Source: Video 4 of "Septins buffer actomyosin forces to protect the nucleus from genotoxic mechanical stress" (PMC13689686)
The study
The authors ask how septins, filament-forming cytoskeletal proteins, relate to the forces made by actin and myosin II. They use cells squeezing through narrow pores and, separately, cells on flat collagen in which myosin II is hyperactivated with a drug.

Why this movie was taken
It belongs to the flat-substrate drug experiments. The cells are Sept9−/− mouse embryonic fibroblasts transfected with GFP-SEPT9_i1 (green, one SEPT9 isoform), so that some actin stress fibres or parts of them carry the septin and others do not. F-actin is labelled with the live dye SPY555-FastAct (magenta). Calyculin A (10 nM), a phosphatase inhibitor that raises myosin II activity, was added 15 min before imaging. Spinning-disk confocal, a subcellular region; three panels side by side, from their colours: F-actin, GFP-SEPT9_i1, and merge (overlap looks white). One frame every 15 s, printed clock 0 to 300 s. Scale bar 4 µm. According to the caption, arrows mark places the authors followed.

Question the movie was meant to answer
How do stress fibre segments with and without GFP-SEPT9_i1 behave over time when myosin II is hyperactivated?

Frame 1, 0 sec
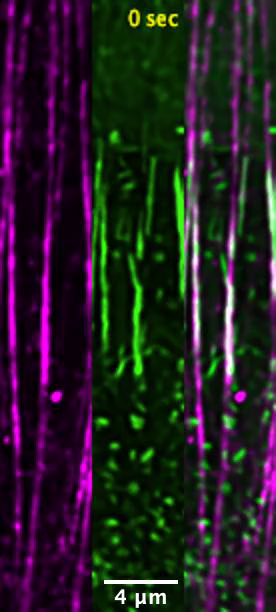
This fibroblast's stress fibres are contractile cables: actin filaments bundled by crosslinkers such as α-actinin and pulled by myosin II, usually anchored to the substrate at adhesions. Septin hexamers and octamers polymerise into filaments that can bind actin and membrane. Because the cell lacks its own Sept9, the tagged isoform reports where SEPT9_i1-containing septins sit. Calyculin A blocks the phosphatases that switch myosin off, so regulatory light chains should stay phosphorylated and tension rise; it also spares other phosphoproteins, so its effects need not all be myosin's. The test is whether decorated and bare stretches respond differently to that load, a comparison helped by finding both along one cable.

After 15 minutes in drug, the cables still run long, nearly straight and roughly parallel, consistent with tension and with no obvious break. This is not an untreated baseline. GFP-SEPT9_i1 coats only the middle stretches, while F-actin continues bare beyond both ends. Actin is also brighter along part of the coated stretch of the central cable, perhaps because septins stabilise or prefer thicker bundles. Some septin does not follow actin: one strand splays off the central cable, and short rods and puncta, possibly membrane-bound or unbundled assemblies, crowd the region beyond one end of the coat.

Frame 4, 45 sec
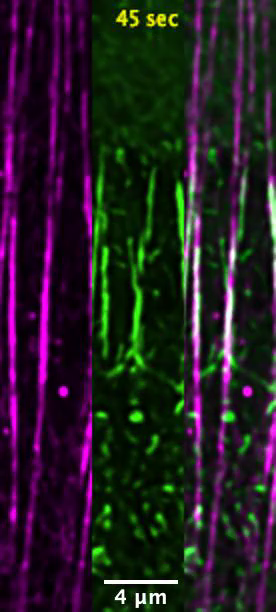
The stress fibres hold under the load: both coated and bare stretches stay taut and mostly continuous, with no clear break, so the two classes have not yet parted ways. One place to watch is the fibre beside the central one. There the end of one septin strand recedes between 15 and 30 s, and by 45 s F-actin looks dimmer near the exposed stretch, though this could be a slight focus change.

The septin is more mobile than the cable. On the central fibre, the compact coat end seen at 0 s opens into a fork by 30 s, and by 45 s thin GFP-SEPT9_i1 filaments reach sideways toward the neighbouring fibres. F-actin beneath stays a single straight bundle, so the septins are probably peeling off or growing into their own network, perhaps along membrane. Rods and puncta beyond the coat reshuffle between frames, but a large cluster on the central fibre persists.

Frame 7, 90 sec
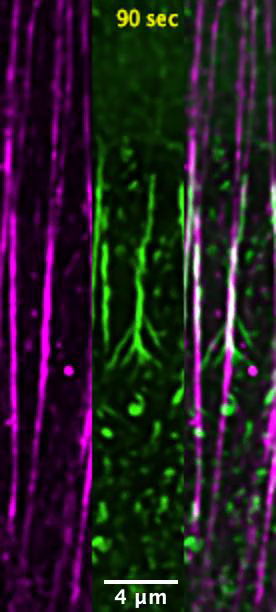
The septin coat on the central stress fibre is coming apart while the actin beneath it stays whole. At 45 s its filaments reach out almost sideways; by 60 s the thin strand toward the fibre on the opposite side has broken or faded, and by 90 s the branches slope back along the cable. Their junction has retreated nearly 1 µm since the start, while the thick, bright actin still ends where it did, so about 1 µm of thick bundle that began under the coat is losing its septin. The septins are probably unzipping from the bundle with their tips held by membrane or cortex, though tension pulling the coat inward could look the same. Little F-actin follows the branches.

The cable stays straight and continuous through coated, newly uncovered and bare stretches alike, so actin load-bearing does not yet visibly differ between them. Farther up, the coat's spur disappears and its gap closes, leaving one continuous strand.

The cluster on the bare stretch opens into a hook. Septins freed from actin elsewhere can curl into rings, so this may be similar.

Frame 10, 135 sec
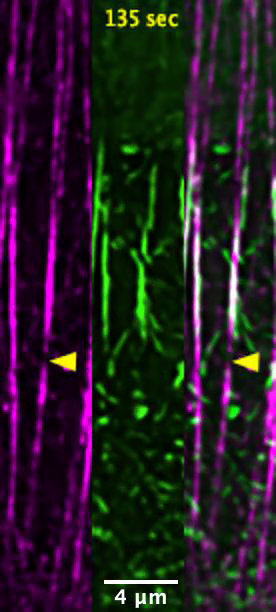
The central stress fibre now gives way, and it does so in thick actin that its septin coat has just left. By 120 s the coat's end has drawn back about 1.5 µm from where it began while the thick actin has not. Over the stretch that fails, most of the GFP-SEPT9_i1 has gone from the cable's axis by then, whereas F-actin is down only about 30% and unbroken. By 135 s actin there has faded to a faint trace over roughly 2 µm, with the coated bundle above undimmed and a short bright stub of the same thick bundle left below it. Both this stretch and the surviving coated one began bright and coated, so initial thickness alone does not explain which failed.

Losing or relocating septins thins stress fibres in other work [PMC9982393], so stripping may have weakened the bundle. Alternatively, rising strain could shed septin and thin actin together; local thinning and elongation mark strain sites on stress fibres [PMC3749209]. The neighbouring fibre stays continuous, so focus alone is unlikely.

The fork collapses into a compact end, leaving some branches as detached strands, consistent with attachment to something other than this cable. Farther up, the coat splits into offset pieces while the actin beneath remains continuous, so septin can separate without the cable failing.

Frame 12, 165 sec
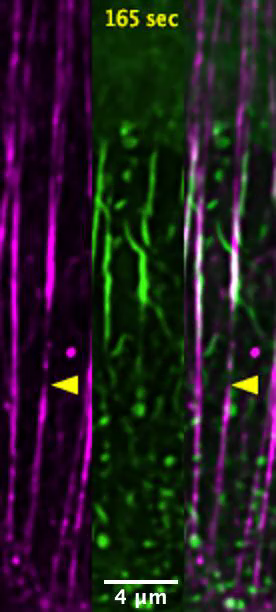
The break widens as both stumps draw apart, so the central stress fibre was carrying tension and this is not just a focus change. Since 135 s the thinned stretch grows from about 2 µm to 4 or 5 µm. The coated stump retreats about 1.5 µm, with most of that after 150 s, while the bright stub on the bare side moves about 1 µm at a steadier pace. Laser-cut stress fibres typically spring back within seconds; this slower, speeding opening suggests creep, probably with faint, beaded residual actin and adhesions resisting recoil until they weaken.

The GFP-SEPT9_i1 coat travels with its actin. Its broken end moves much farther than its upper junction, so the thick coated stretch shortens yet stays bright and unbroken. That fits myosin contracting an intact, septin-bound bundle, though loss of material from its end would also shorten it. The neighbouring fibre's bare stretch still holds, so lacking septin does not by itself cause failure.

Beyond the coat, septin rods look more like rounder puncta, which may be a slight focus change rather than curling into rings.

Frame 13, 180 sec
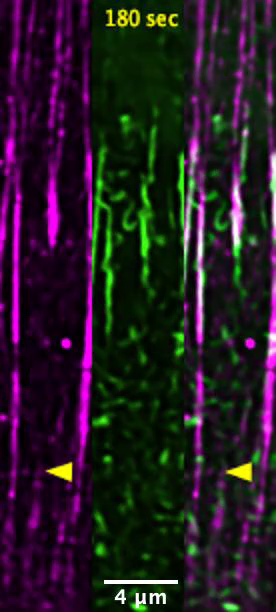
The central stress fibre now breaks completely. The faint actin beads that had bridged the gap are gone, and the separation jumps from 4 or 5 µm to 12 µm or more. The earlier creep was therefore probably a few residual filaments holding back stored tension until they failed. The coated stump recoils about 3 µm since 165 s. The bare side loses more length, leaving dim fragments near the arrow, through recoil, disassembly or both. Dim bundles around those fragments also look broken into short pieces, and septins far from the cable rearrange unusually much in this interval, so a focus change may exaggerate the loss on that side.

The coated stump stays bundled and its actin looks shorter and wider, as if contracting under myosin. GFP-SEPT9_i1 trails roughly 2 µm beyond the actin end, so septin and actin do not recoil as one unit; septin probably remains partly tethered to membrane. Beside the coat, a splayed branch appears to have curled into a hook.

The neighbouring fibre now thins just beyond its own coat, whose end has also drawn back about 1 µm since the start, a milder echo of the central fibre's failure. It remains continuous.

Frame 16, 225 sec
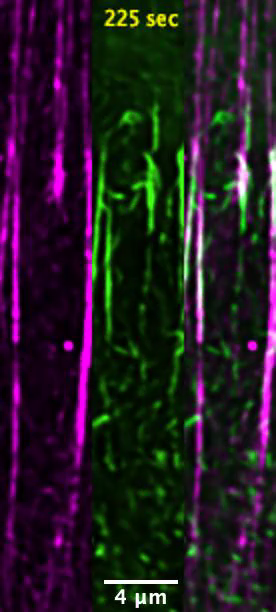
The broken central fibre keeps recoiling, but its two sides behave differently. The coated actin stump hardly moves between 180 and 195 s, then retracts a little over 1 µm in each 15 s step. Its free end moves farther than its inner end, so it shortens from about 3.2 to 2.4 µm into a compact, spindle-like bundle, consistent with continued myosin contraction. The pause is not special to the stump: septins throughout the field are also nearly still then, so it cannot be credited to attachments gripping this bundle. On the bare side, the followed end, marked by the arrow, shifts about 1 µm by 195 s and over 4 µm more by 210 s. By 225 s little of that segment is recognisable, so disassembly probably accompanies recoil.

The GFP-SEPT9_i1 tail lags behind actin until 210 s. By 225 s the bright coat has shortened, leaving dim beads along the old track, as if the tail snapped or was shed from a tethered portion. The hook opens as a strand projects sideways from the stump.

The neighbouring fibre's thinning has not progressed to rupture, so weakness beyond a coat does not guarantee failure.

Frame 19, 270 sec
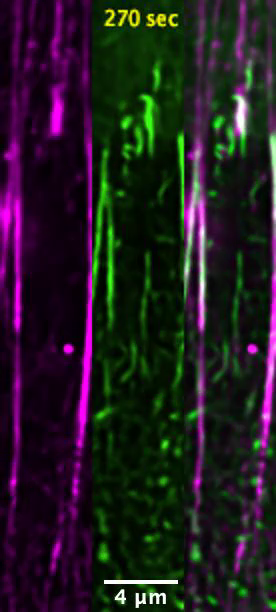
The coated stump of the broken fibre now recoils mainly by being hauled along. Both its ends travel roughly 3 to 3.5 µm, fast between 240 and 255 s, while its actin stays about 2.5 µm long. The earlier shortening has largely stalled, so the pull probably comes from the cable above it, still anchored and contracting beyond this region. The stump remains one dense, septin-bound bundle.

GFP-SEPT9_i1 splits into travelling and left-behind pools. The main coat follows the actin, and its overhanging tail shortens. The side strand swings back along the recoil path, looks separate by 255 s with a little F-actin at its near end, then lies curled beside the stump by 270 s. The nearby hook breaks into small curved pieces, as might happen when septins lose a straight, taut template. On the old track, the dim beads of 225 s give way to a continuous thin septin filament that brightens, without visible actin. Septin is therefore probably reassembling or gathering there, perhaps on membrane, rather than just being left behind.

The neighbouring fibre's bare stretch still holds. F-actin begins to gather where its coated strands converge, where signal is about half higher than at 225 s, perhaps local contraction.

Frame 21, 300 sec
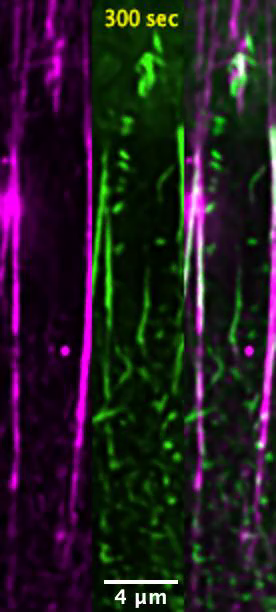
The coated stump of the broken fibre now buckles and loosens as it is pulled farther away. By 285 s its actin kinks, and by 300 s it is a dimmer, crooked bundle with a thin actin tail. Its coat's trailing end has moved about 3 µm since 270 s, the tip of the actin tail only about 1.5 µm. With one end free it can bear little tension, so continued contraction probably crumples it; partial unbundling or tilting out of focus may add to this.

GFP-SEPT9_i1 folds with it: its overhang is gone and the actin tail now outreaches the coat. The curled side strand follows and merges into this mass, so it was probably still tethered by a little actin. The hook's fragments stay behind as a row of short rods, consistent with membrane or cortical anchorage. The lone septin filament on the old track brightens further, still without visible actin.

The neighbouring fibre ends the movie unbroken, and F-actin keeps condensing into a dense focus where its coated strands converge, perhaps load shifted onto it or local contraction. Faint septin runs along its "bare" stretch, so that stretch may not be wholly septin-free. Rupture in newly uncovered actin beside a surviving coat fits septin reinforcement, but one break cannot prove it.

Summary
Stress fibres are actin bundles that myosin II pulls tight. Calyculin A keeps myosin phosphorylated, raising tension, while GFP-SEPT9_i1 coats only parts of the cables. Until 120 s the actin stays continuous, but the coat on the central fibre frays and its end draws back about 1.5 µm, uncovering thick actin. At 135 s that newly uncovered stretch thins abruptly, just beyond the remaining coat. The gap creeps open to 4 or 5 µm by 165 s, then jumps to at least 12 µm at 180 s, probably as the last filaments fail. The bare side recoils and largely disappears by 225 s. The coated side survives as a compact bundle, shortening until about 225 s, then being hauled along, probably by the cable still attached above. By 300 s it is crumpled and dimmer. Some septin travels with it and some stays behind, so septin is probably held by both actin and membrane or cortex. The neighbouring fibre thins beyond its coat but remains unbroken.

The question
The movie answers partly. The one clear rupture occurs where GFP-SEPT9_i1 is absent at the time (135 to 180 s), and that side then fragments and is largely lost (180 to 225 s). The segment still coated does not break; it recoils, shortens and finally crumples (165 to 300 s). The failing stretch was itself bright and coated at 0 s and lost most of its septin by 120 s, when its actin was down only about 30%. So a thicker starting bundle does not by itself explain survival, and loss of septin before failure fits reinforcement. However, the same strain might strip septin and thin actin. The neighbouring fibre's bare stretch survives, though faint septin lies along it. One break, with no untreated or septin-free control here, cannot establish protection.

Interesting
1. Septin returns to an empty track. Dim beads at 225 s give way to a continuous thin filament that brightens to 300 s without visible actin. I am confident it brightens, unsure whether this is reassembly, bundling or focus, and unsure of its anchor. A membrane marker with TIRF, photobleaching, or a SEPT9 mutant unable to bind membrane would test this.

2. The coat leaves before the cable fails. Septin over the future break is roughly halved by 105 s, while most actin loss comes between 120 and 135 s. I am confident of this order in this one fibre; confidence in a causal link is low. Acutely removing septin, or laser-cutting coated, boundary and bare sites, with many fibres scored, could separate cause from shared strain.

3. Surviving fibres change after the rupture. A dense actin focus builds where coated strands of the neighbouring fibre converge, most steeply from 240 to 285 s. The fibre on the other side of the break also looks brighter from 180 s, but it moves into view, so that brightness is hard to compare. Load redistribution or local contraction could explain the focus, as could focal shift; confidence is low. Z-stacks, labelled myosin and traction-force imaging would help.

